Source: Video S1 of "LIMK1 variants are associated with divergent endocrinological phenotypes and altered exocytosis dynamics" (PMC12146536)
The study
The authors describe two people with different LIMK1 missense variants (Gly511Ala and Ala43Thr). LIMK1 is a kinase that phosphorylates the actin regulator cofilin. They express wild-type or variant human LIMK1 in INS-1 rat insulinoma cells, which release insulin when stimulated, and test exocytosis.

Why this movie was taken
It should be the wild-type LIMK1 reference. Cells stably expressing it were transfected with NPY-pHluorin, a vesicle cargo tagged with a pH-sensitive GFP that is quenched at acidic pH and fluoresces at higher pH, and with pH-insensitive NPY-sfCherry. The single greyscale panel is presumably the pHluorin channel, in a processed view of part of a cell. TIRF imaging, one frame every 0.2 s: about 15 s in low KRB (1.5 mM glucose, 5.4 mM KCl), then about 60 s in high KRB (16.7 mM glucose, 40 mM KCl). The clock and buffer are printed. Scale bar 1 µm.

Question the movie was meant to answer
When, where and for how long do exocytotic events appear before and after the change to high glucose/potassium, and how bright are they?

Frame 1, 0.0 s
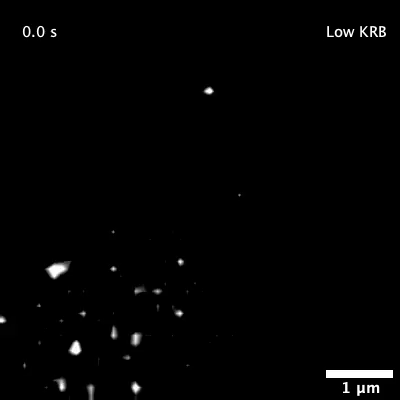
This INS-1 cell stores NPY with insulin in dense-core vesicles, whose acidic lumen keeps NPY-pHluorin quenched. When a vesicle at the membrane fuses, protons escape through the fusion pore and the cargo lights up, then dims as NPY disperses or, if the pore recloses, as the vesicle reacidifies. In beta cells generally, raised glucose closes K-ATP channels, while 40 mM KCl depolarises the membrane directly. Calcium then enters through voltage-gated channels and triggers SNARE-mediated fusion. LIMK1 acts on the route to the membrane: by phosphorylating cofilin it restrains actin severing, and the cortical actin mesh can both hold vesicles back and help deliver them. The coming switch to high KRB asks how well this machinery responds with, presumably, wild-type LIMK1.

The cell is now in low KRB, where calcium entry and fusion should be low. Even so, a few bright and many faint NPY-pHluorin puncta, mostly about 0.4 µm or smaller, cluster in one part of the footprint, with one bright spot far from them. They could be spontaneous fusions, cargo lingering at earlier sites, or incompletely quenched vesicles; one frame cannot separate these. The dark area need not lack vesicles, since docked acidic ones would be invisible and processing may remove dim signal.

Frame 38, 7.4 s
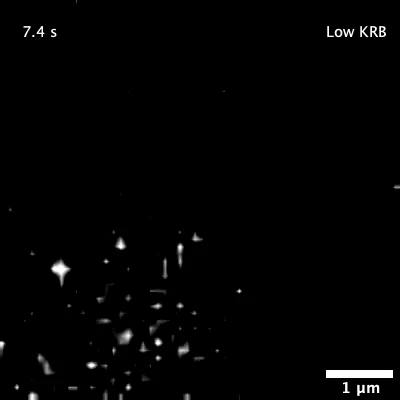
Still in low KRB, the cell shows no clear evoked secretion. One NPY-pHluorin spot stays bright in essentially the same place throughout, with only its outline wavering. Freely released NPY usually disperses within seconds or less, so this is more likely cargo held in a tethered, poorly acidified vesicle, or in one whose fusion pore has stayed open, than a fresh full fusion; saturation could hide slow dimming.

The other bright puncta of the first frame do not last: most are gone or rearranged by 1.2 s, and faint ones keep replacing one another within the same patch. That makes long-lingering cargo unlikely for most of them. Brief fusions or vesicles shifting in the evanescent field could contribute, but the thin, straight-edged shapes suggest that much of this is dim, diffuse cell signal crossing the processing threshold, so they should not be counted as exocytosis. The brightest flicker keeps returning to one place near the middle of the patch, perhaps where that dim signal is strongest.

The isolated distant spot does not wander away: it lights up in about two thirds of the frames, nearly always within 0.1 µm of one position. That fits a single dim, fixed vesicle close to the display threshold.

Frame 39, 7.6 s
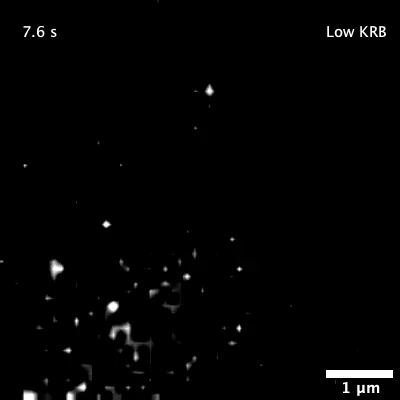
The cell still shows no secretory response that can be separated from background, as expected in low KRB, where little calcium should be entering. Across one 0.2 s step nearly every faint punctum in the patch is replaced, often without a counterpart within a few tenths of a micrometre. Docked beta-cell granules generally creep less than about 0.1 µm in that time, so vesicle movement cannot explain such turnover; this strengthens the view that most of it is dim signal crossing the processing threshold.

The long-lived NPY-pHluorin spot remains, its centre shifted by less than 0.1 µm, which fits a tethered vesicle, though its changing outline could account for the shift. One compact, bright spot stands out inside the patch, but it is not a new opening: signal within about 0.1 µm was larger still at 7.2 s and weaker at 7.4 s. The isolated distant spot also blinks on again in its usual place. Both look like sites that hover around the display threshold; only an abrupt rise that persists and then decays would support a spontaneous fusion.

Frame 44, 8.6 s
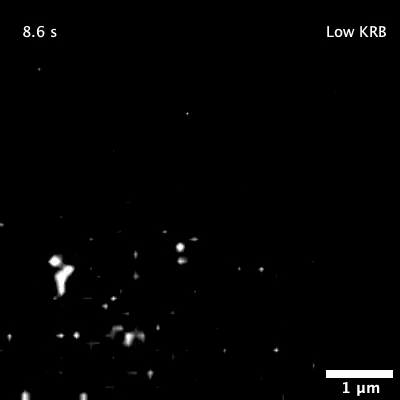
The cell remains in its unstimulated state, and no secretory event stands clear of background. The long-lived NPY-pHluorin site persists, but it is less steady than the notes so far suggested: it dims and spreads at 8.4 s, then by 8.6 s is bright again as a lobed shape about 0.6 µm long. Vesicle reacidification usually takes seconds, so it is unlikely to explain a dip within 0.2 s. A tethered vesicle shifting in depth in the evanescent field, or two or more close vesicles, would fit better, though noise and processing could also reshape the signal. The last brightening could be a pore opening beside the old cargo, but it needs to persist to count.

The compact spot noted at 7.6 s is smaller in the same place at 7.8 s and gone by 8.0 s. A very brief fusion is possible, but a similar spot beside it appears and vanishes just as quickly, so flicker remains the simpler reading.

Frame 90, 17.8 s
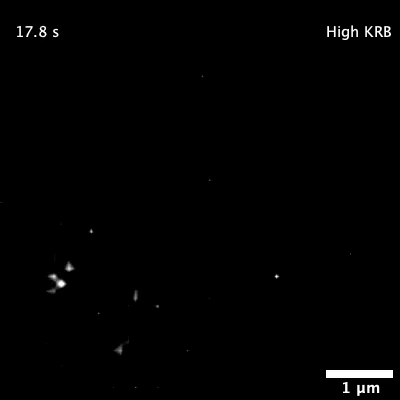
The cell has just entered high KRB, but it shows no clear burst of exocytosis yet. Potassium depolarisation can open calcium channels within milliseconds and fuse primed granules within about a second; when the new buffer actually reached this cell is unknown.

Before the switch, signal fell across the whole view at once. Between 8.8 and 9.2 s the long-lived NPY-pHluorin site collapsed, the flickering patch lost most of its lit area, and the isolated distant spot stayed dark from then on. Vesicles would not reacidify or empty in step like this, so a shift in focus, a lift of the membrane out of the evanescent field or altered illumination is more likely. The 8.6 s brightening therefore did not persist.

The long-lived site returns at 15.4 s, only 0.4 s after the printed switch, blinks, and is lit in every frame from 17.2 s, now as a cluster of small spots. Calcium-triggered pore opening would fit the timing, but the same site was at least as bright in low KRB, so cargo already there coming back into view is simpler. The patch stays dim, so whatever changed has not been fully reversed. Isolated spots elsewhere do not last and do not show evoked release.

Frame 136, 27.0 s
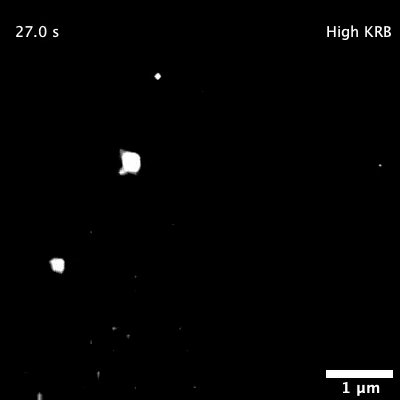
The cell now gives its first convincing sign of evoked exocytosis. About 1.9 µm from the long-lived site, where nothing had lasted before, a weak NPY-pHluorin spot is lit in every frame from 22.0 s, jumps to more than twice its earlier area between 22.8 and 23.0 s, and is intense and about 0.4 µm across from then until now. Weak signal followed by a step and a steady plateau fits a fusion pore that first flickers and then stays open, neutralising an acidic vesicle. An already neutral vesicle moving closer to the membrane remains possible.

The long-lived site has been lit in every frame, varying in size and dipping briefly around 19.4 s, and is compact by about 20.8 s. This continues its return after the switch, so a separate fusion there has no support.

The new site shows no sign of dispersing, so NPY may be held behind a narrow pore or in a partly dissolved core. Its outline should shrink if the signal fell, even though the centre is saturated, and it does not. The delay of about 8 s after the switch could reflect buffer arrival or vesicle priming. The tiny bright spot elsewhere lies where a similar one flashed in low KRB, so it is not a fresh fusion site.

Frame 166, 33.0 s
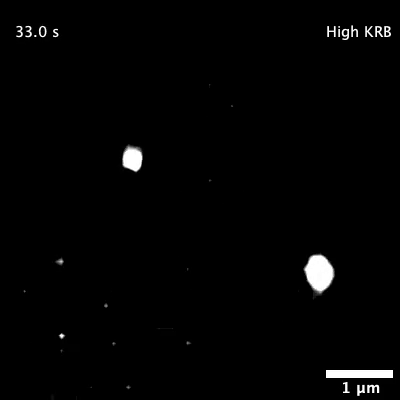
The stimulated cell now appears to open a second secretory site. More than 3 µm from the two earlier spots, NPY-pHluorin first blinks on at 28.2 s, comes and goes until about 29.8 s, then stays lit and grows unevenly, with setbacks at 32.4 and 32.6 s. Between 32.8 and 33.0 s its area suddenly doubles, leaving an intense spot about 0.6 µm long. Return to exactly the same place, ending in a step, is unlike the background flicker and fits a fusion pore that opens and closes before it stabilises; pores in beta cells are known to flicker in this way (PMC6557626). Slow core dissolution, neighbouring vesicles fusing in turn, or a neutral vesicle approaching the membrane are also possible. The widening need not be NPY spreading, because a brightening spot also covers more area above threshold.

The long-lived site has shrunk to roughly half its earlier average since about 28 s and flickers between weak and bright; partial cargo loss, reacidification or a slight focus change could do this, and sfCherry could separate them. The first evoked site stays bright and nearly fixed, suggesting retained cargo. The tiny spot at 27.0 s vanished within a second.

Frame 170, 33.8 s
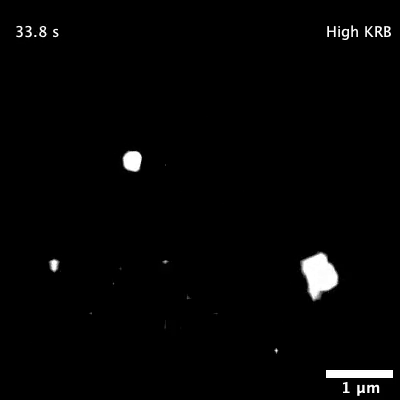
The stimulated cell's newer secretory site brightens further: NPY-pHluorin there jumps from about 0.6 to 0.8 µm long between 33.0 and 33.2 s, and stays larger through 33.8 s. The step fits a pore opening wider, or a neighbouring vesicle fusing beside the first. The asymmetric, lobed outline slightly favours more than one vesicle, but the lobes change every frame, so they cannot be counted as separate fusions. Freely released NPY would diffuse away within a fraction of a second, so the lasting signal is probably cargo still in a fused vesicle or clinging to its exit. The smaller outline at 33.8 s is within flicker, so no decay is established; saturation hides peak brightness.

The earlier bright site holds its size and place, consistent with retained cargo. The long-lived site, a remnant at 30.0 s, stays detectable throughout but alternates between weak and bright. It was therefore not emptied, though reopening pores, vesicle depth changes and thresholding all remain possible.

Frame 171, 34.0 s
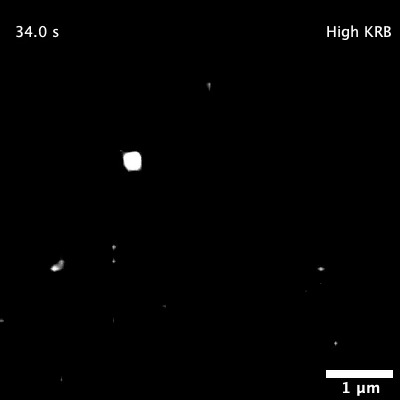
The stimulated cell abruptly loses the NPY-pHluorin signal at its newer secretory site: an intense patch about 0.7 µm long at 33.8 s is only a few specks 0.2 s later. Reacidification normally takes seconds, so it is a poor explanation. Sudden escape fits better: the pore probably dilated, or the retained core dissolved or detached, and free NPY can diffuse micrometres away in one frame. In other beta cells, labelled NPY brightens as the lumen neutralises and then vanishes suddenly when the pore widens (PMC6557626). No spreading cloud is seen, though thresholding could hide one. A vesicle pulled quickly out of the evanescent field would look similar, but a focus shift would not, because the earlier bright site keeps its size and place.

The site blinked for about 5 s from 28.2 s but was intense for only about 1 s, so a flickering, restricted pore that finally gave way fits its history. Such a unified loss weakens my idea of independently fusing neighbours, though vesicles fused to one another could empty together. The earlier site still retains its cargo, so release timing differs between sites in this cell.

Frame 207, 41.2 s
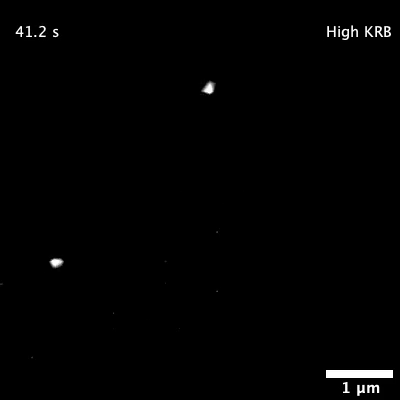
The stimulated cell ends its longest convincing secretory event. The first evoked site, intense since 23.0 s, holds its size to 37.2 s, then shrinks at 37.4 and 37.6 s and is gone by 37.8 s, a lifetime of roughly 15 s. The outline of a saturated spot should still contract if the signal fades, and it does not until the last 0.6 s, so slow leakage throughout is unlikely. The ending is only slightly slower than the newer site's collapse within 0.2 s. It fits cargo held for many seconds and then let go as the pore widened or the core came loose; a pore that reclosed would usually let the vesicle reacidify over seconds, and withdrawal from the membrane would look alike. A general focus shift is unlikely, because the long-lived site persists.

About 1.6 µm from the vanished site, NPY-pHluorin brightens by 41.2 s. This is the isolated spot that blinked in low KRB, went dark with the rest of the view at about 9 s, and has blinked again since; it is no larger now than it was then. A persistent, incompletely quenched vesicle is therefore more likely than a new pore opening.

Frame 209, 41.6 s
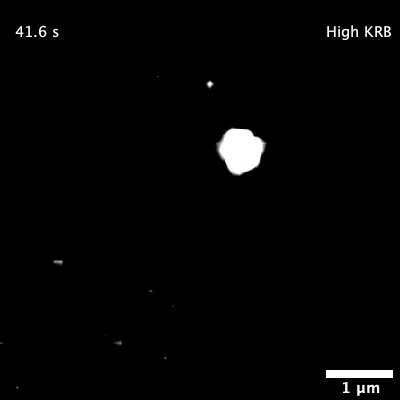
The stimulated cell now shows its clearest sudden exocytosis. About 26 s into high KRB, NPY-pHluorin appears at a spot that had no detectable signal at 41.2 s: intense and about 0.45 µm across at 41.4 s, then about 0.7 µm by 41.6 s around nearly the same centre. A calcium-triggered fusion pore neutralising an acidic, previously invisible vesicle would produce this abrupt onset, unlike the second site's seconds of blinking before its step. No existing spot could have moved there: the nearest lies about 1 µm away and is back in its own place at 41.6 s.

The even growth could be NPY beginning to spread, further unquenching, or a pore that opened partway through the first exposure; saturation hides which. Fully free NPY should already have thinned, so much of the cargo is probably still held.

Both spots bright at 41.2 s weaken, the nearer briefly to a speck, which is how both have behaved in either buffer.

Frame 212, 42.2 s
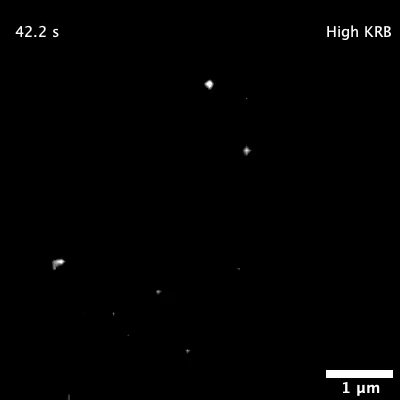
The stimulated cell completes its briefest clear exocytotic event. NPY-pHluorin at the newest site stays intense from 41.4 to 42.0 s, reaching about 0.9 µm across, then collapses by 42.2 s to a dim speck about 0.1 µm from the former centre. Reacidification is too slow to explain such a loss. The likeliest sequence is that the vesicle neutralised through a pore that first held back much of its cargo, then the pore dilated or the core broke up and NPY diffused away. In human beta cells, such a bright phase before NPY release averages about 0.9 s (PMC6557626), close to what is seen here. Rapid vesicle withdrawal remains possible, and thresholding could hide a thin escaping cloud. The speck could be leftover cargo or flicker.

Signal here lasted 0.6 to 1 s. The second site was intense for about as long, after seconds of blinking, and the first for about 15 s, so cargo retention varies widely within this one cell. The neighbouring spot disappears at 41.8 s and recovers by 42.2 s; such blinking still does not establish a fusion there.

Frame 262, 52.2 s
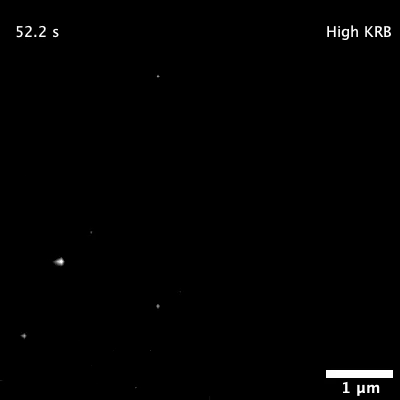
The stimulated cell shows no new exocytosis in this stretch. No spot resembling the three earlier events appears in any frame, so even a release lasting less than a second would have stood out. About 37 s into high KRB the most easily released vesicles may be spent or calcium entry may have declined, though so few events could also simply leave a gap.

The neighbouring spot keeps blinking in its place, including at 44.2, 47.0 and 49.0 s, but is weaker than in low KRB. Sustained pore opening is not supported, and a dim vesicle near the display threshold remains the best reading. At the newest site the leftover speck is gone by 42.4 s, consistent with nearly complete cargo loss. Within the patch, brief spots such as those at 45.6 and 49.4 s fall where flicker was strongest in low KRB and do not persist.

The long-lived site stays in place, changing between bright, weak and undetectable from one frame to the next with no trend. Vesicle pores reopening would not be expected to vary so independently every 0.2 s, so this probably reflects persistent, incompletely quenched cargo close to the display threshold.

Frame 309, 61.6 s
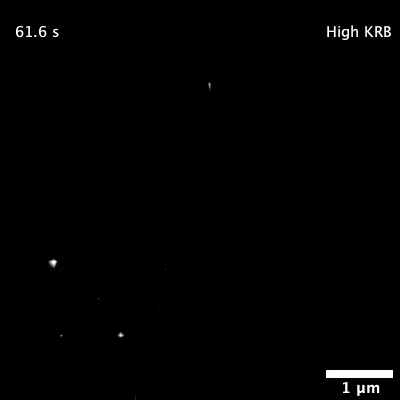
The cell, now about 46 s into high KRB, has produced no new exocytosis since 42 s. The long-lived site is still present and compact, with its centre only about 0.1 µm from where it was at 52.2 s. Tethered, incompletely quenched cargo would behave this way, and the changed outline alone could account for the shift. Its average size has hardly changed over this stretch, so it is neither emptying nor gaining cargo.

The brightest of the weaker NPY-pHluorin spots lies about 1.4 µm from the long-lived site. It is not a newcomer: signal has flashed within about 0.1 µm of this place since low KRB, including at 53.2 s, so it probably marks the brightest part of the cell's dim background, or a poorly quenched vesicle, rather than a newly opened pore.

No spot as large as the three earlier events appears in any frame between 52.2 and 61.6 s, so the silence is real for releases of that brightness. Primed vesicles may be running out or calcium channels inactivating; dimmer fusions hidden below the display threshold cannot be excluded.

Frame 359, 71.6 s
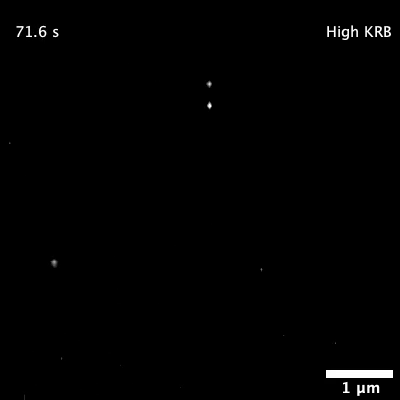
The cell, about 56 s into high KRB, adds no exocytosis: no spot like the three earlier events appears in any frame since 61.6 s. The long-lived site is larger at 65.0 s and small and dim at 71.6 s, but this is not a decline. It switches between bright, weak and undetectable every few tenths of a second around a steady average, as expected of retained cargo lying close to the display threshold.

The spot near it at 61.6 s comes and goes in the same place, so sustained pore opening there is not supported. About 3.5 µm from the long-lived site, a weak NPY-pHluorin point recurs; this is the isolated spot that blinked in low KRB, and it is now lit in only about a fifth of frames. A second point joins it about 0.3 µm away, close to where one had flashed at 6.2 s. Both are only about one camera pixel wide, so noise near the threshold, or one dim vesicle and a neighbour, explains them better than a fusion beginning.

Release has probably slowed as primed vesicles run low or calcium entry declines, though a silent half-minute could also be chance with so few events.

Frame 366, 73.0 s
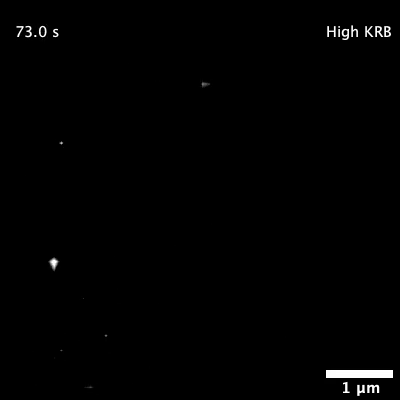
The cell, about 58 s into high KRB, still shows no new evoked exocytosis. The long-lived site is bright again at 71.8 s, undetectable at 72.0 s, and bright at 72.8 and 73.0 s, always in nearly the same place. Cargo that had been released could not return within 0.2 s, nor would a vesicle reacidify and reopen its pore that often, so retained cargo that fluctuates around the display threshold is the simplest explanation.

The brighter member of the distant pair vanishes by 71.8 s, which argues against sustained fusion there. Its weaker neighbour recurs as a faint mark, shifted by about 0.05 µm; such recurrence makes random noise less likely and could mark a dim, docked vesicle. A tiny point about 1.8 µm from the long-lived site, faint at 71.8 s, is brighter at 73.0 s, but it is too small to call a fusion.

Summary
INS-1 cells store NPY with insulin in acidic vesicles, so NPY-pHluorin should light up when a fusion pore lets protons escape. High potassium should depolarise the cell, admit calcium and trigger SNARE-mediated fusion; calcium and actin are not imaged here. In low KRB (to about 15 s) the cell showed one long-lived bright site and a flickering patch, but no clear fusion; both dimmed together at about 9 s, probably because the imaging or membrane position changed. In high KRB, three convincing sites lit up in turn. The first blinked from 22.0 s, jumped at 23.0 s, held steady, and was gone by 37.8 s. The second blinked from 28.2 s, became intense at 33.0 s and collapsed within 0.2 s at 34.0 s. The third appeared abruptly at 41.4 s and collapsed by 42.2 s. No similar event occurs in any later frame to the end (75.0 s). The long-lived site returned soon after the switch and kept fluctuating, probably holding incompletely quenched cargo. Pore opening and cargo release best explain the three events, though vesicle movement in depth is not excluded.

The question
The movie answers partly. Clear events appear only in high KRB, becoming intense about 8, 18 and 26 s after the switch, at three separate sites that stay intense for roughly 15, 1 and 0.8 s. Best evidence: 22.8–37.8 s, 32.8–34.0 s and 41.2–42.2 s. Peaks saturate, but the area above threshold ranks them: the third is largest (about 0.45 µm²), then the second (0.33 µm²), and the first is small and steady (about 0.09 µm²). Three events in 60 s against none in 15 s is weak proof of stimulation: at an unchanged rate, none would fall in the low period about half the time, and the view dimmed for the last 6 s of that period. In another recording from the same study, a spot stays lit for about 8 s in low KRB, so lasting signal alone does not prove stimulation. Fusions dimmer than the display threshold may be missed, and one unlabelled cell cannot show LIMK1's effect.

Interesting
1. The time cargo is held differs nearly twentyfold within one cell, yet all three sites end quickly, within 0.2 to 0.6 s. The brief events are close to the mean NPY release time of 0.87 s in human beta cells, where a restricted pore neutralises the vesicle before widening (PMC6557626). The first two sites also blink before their step, as a flickering pore would. The timing is fairly certain, its cause is not. The sfCherry channel would separate cargo loss from reacidification; a brief acid wash would show whether each pore is open.

2. The spot that brightened at 41.2 s lies within about 0.1 µm of the isolated spot at 0.0 s. It blinked in about two thirds of early frames, went dark with the rest of the view from about 9 to 15 s, then blinked in a fifth to a third of frames, never larger than in low KRB. A second persistent, poorly quenched vesicle is likelier than repeated fusion. Confidence is moderate. Ammonium and acid pulses, with sfCherry tracking, would test it.

3. The three clear events lie outside the patch that flickered in low KRB. Averaged over time, that patch is mostly a diffuse glow whose flicker is unrelated from frame to frame, so it probably reflects dim cell signal rather than vesicles. Whether release-ready vesicles avoid this region is uncertain with three events. Raw data from many cells, with docked vesicles and cortical actin mapped, would test this.

